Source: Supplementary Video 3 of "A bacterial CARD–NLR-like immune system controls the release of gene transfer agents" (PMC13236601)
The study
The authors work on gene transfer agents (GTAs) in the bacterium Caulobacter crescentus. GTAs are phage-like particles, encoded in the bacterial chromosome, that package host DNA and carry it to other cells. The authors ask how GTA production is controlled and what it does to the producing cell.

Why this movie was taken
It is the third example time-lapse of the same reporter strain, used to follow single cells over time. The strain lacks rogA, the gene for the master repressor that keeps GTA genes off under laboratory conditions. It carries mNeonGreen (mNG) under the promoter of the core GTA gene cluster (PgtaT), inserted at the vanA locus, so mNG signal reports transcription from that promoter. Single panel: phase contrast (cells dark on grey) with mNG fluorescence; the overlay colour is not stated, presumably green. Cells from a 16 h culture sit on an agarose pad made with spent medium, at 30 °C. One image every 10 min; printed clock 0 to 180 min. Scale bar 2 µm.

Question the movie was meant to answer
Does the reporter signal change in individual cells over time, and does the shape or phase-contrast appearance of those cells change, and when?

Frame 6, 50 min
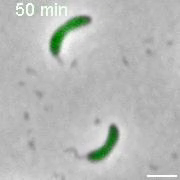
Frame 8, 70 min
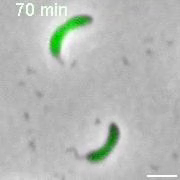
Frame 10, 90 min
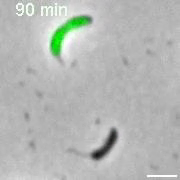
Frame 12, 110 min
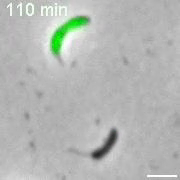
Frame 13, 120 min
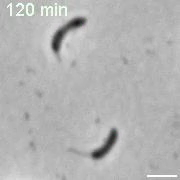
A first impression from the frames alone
Each cell shrinks while still holding mNG, one frame before all mNG is lost. Frames: the lower cell shortens from about 3.3 to 3.0 µm at 80 min, still phase-dark and fluorescent, and has no mNG at 90 min. The upper cell shortens from about 4.0 to 3.7 µm at 110 min, still bright, and has no mNG at 120 min. The order is the same in both cells although they fail 30 min apart. Established: canonical holin-endolysin lysis of rods usually ends in rounding or bursting, without a slow contraction that retains protein. Inference: a first lesion, such as ion leak or loss of proton motive force, removes turgor, and a second, larger breach releases protein. The companion movies recalled in the summary, where cells lacking lypABC shrink but keep mNG for hours, support separating the two steps. Shrinkage could instead be active dehydration or the start of a single slow breach.

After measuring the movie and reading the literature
One lysing cell clearly shrinks before it leaks
In 1 of 4 lysing bacteria that make gene transfer agents, the cell clearly shrank while still holding its fluorescent protein and lost it by the next image; 3 of 3 cells without the lysis genes shrank by a similar amount and kept the protein for hours.

When a Caulobacter cell makes gene transfer agents it fills with mNG and then dies. Does it first lose volume, or protein? Tests of the proposed cause (turgor or ion leak), and a comparison with non-producing cells, cannot be made from these movies.

The lower cell answers the order question clearly. Between 70 and 80 min it shortened from 3.11 to 2.84 µm and lost 13% of its area. This held at four thresholds after drift correction. Its mNG image also shrank and brightened, while the neighbour did not shrink. By 90 min all mNG was gone and the cell contracted again.

It is the only clear case among four lysing cells. The upper cell lost 4% in length at 110 min, about twice the usual scatter, with almost no change in its saturated mNG image. Its main contraction came as mNG vanished. The cells of Videos 1 and 2 did the same after a 2% hint. At 10-min sampling a brief intermediate would often be missed, so these three neither prove nor exclude it.

In the strain without lypABC, 3 of 3 cells contracted by 9-12% in length and 13% in area while keeping mNG. In that strain contraction needs neither LypABC nor bulk protein loss. In Video 4, mNG collapse and dye entry came about 440 min later. Three results go against a tidy two-breach story. Extended Data Fig. 1b shows faint propidium iodide early in both Video 5 cells, so dye exclusion is clean in one of three. mNG halves over 130-180 min, which could include slow leakage. And the Video 4 cell lengthens at its late breach, whereas lysing cells contract further.

My inference is that contraction marks loss of turgor in a dying cell and that LypABC-dependent rupture follows. Metabolic collapse without a lesion fits as well, and a progressive breach fits the three unclear lysing cells: Video 2 has a contracted, still-dark cell with 7% of its mNG. That mutant and lysing contractions are the same event rests only on similar size.

The paper already reports pole contraction in both strains and retained mNG in the mutant. For lysing cells it lists mNG loss first, the reverse of the lower cell, and its strip omits 70 min. Staged shrinkage is known in E. coli under LL-37, and energy loss before lysis in phage lambda. What remains new is one clear reversed order and a matching contraction size across strains: a lead, not a rule.

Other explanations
1. One progressive breach, with contraction and leakage starting together. For: 3 of 4 lysing cells; Video 2 at 120 min is contracted, 7% of mNG left, still phase-dark (darkness 123, then 89). Against: lower cell; 3 of 3 mutant cells contract without LypABC. About 25% for lysing cells.
2. Energy or metabolic collapse after host-DNA packaging, with water loss and no membrane lesion. For: length growth ends, mNG stays for hours, the paper suggests death by genome digestion. Against: faint early PI in Video 5. Not separable from turgor loss by other means; about 35%, overlapping the main account.
3. Artefact of display, focus or drift. Lower cell: two channels, four thresholds and a steady neighbour speak against it, under 5%. The 2-4% hints in the other three cells: about 30%, since saturation and halo changes are similar in size.
4. Lysis between the channel exposures of one frame. Could explain Video 2 at 120 min; not the lower cell, whose mNG image is itself shrunken.
5. Pad drying or osmotic drift. Cells on one pad contract at different times (80 and 110-120 min; 60 and 100 min), so about 5%; no non-producing cell to exclude it.

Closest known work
Nearest: PMC13236601, the source (opened). Same: contraction in both strains, mNG kept in the mutant. Left as new: in 1 of 4 lysing cells the order is contraction first; a matching 13% area loss measured in that cell and in 3 of 3 mutant cells. 
Nearest outside: PMC5509375 (opened). E. coli under LL-37 shrinks moderately at outer-membrane breach and again at cytoplasmic-membrane permeabilization, 'presumably due to loss of osmolytes'. Same: growth halt and staged shrinkage. Differs: external peptide, species, periplasmic GFP. 
PMC10865782 (opened): lambda lysis, PMF loss ~19 s and ThT signal ~10-13 s before lysis; energy failure before release is thus known. Differs: polar blowout, no slow contraction with retained protein in the passages read; its ghosts can also keep rod shape. 
PMC9632790 (opened): Caulobacter GTAs and lysis; no contraction in the passages returned. 
PMC11774018 (opened): LL-37 growth traces; no matching contraction in the passages returned. 
PMC10808066, PMC12547243: abstracts only, not opened.

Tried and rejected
Half-maximum lengths alone were noisy, so fixed and multiple thresholds were used. Segmentation breaks discarded: Video 1 at 90 min (1.5 µm; lower thresholds give 4.08 µm) and upper cell at 180 min. Drift and field-wide focus rejected for the lower cell. Upper-cell mNG retention not quantified (saturation). My red-minus-green PI measure dropped as proof of dye exclusion while mNG is bright; the separate PI panels of Extended Data Fig. 1b are used instead and are clean only for Video 4. Slow mNG fading in mutants not used as evidence for or against a leak. Claim that both cells in this movie show the order, rejected. Non-producing control, potential, osmotic and fast-imaging tests: not possible with these files.

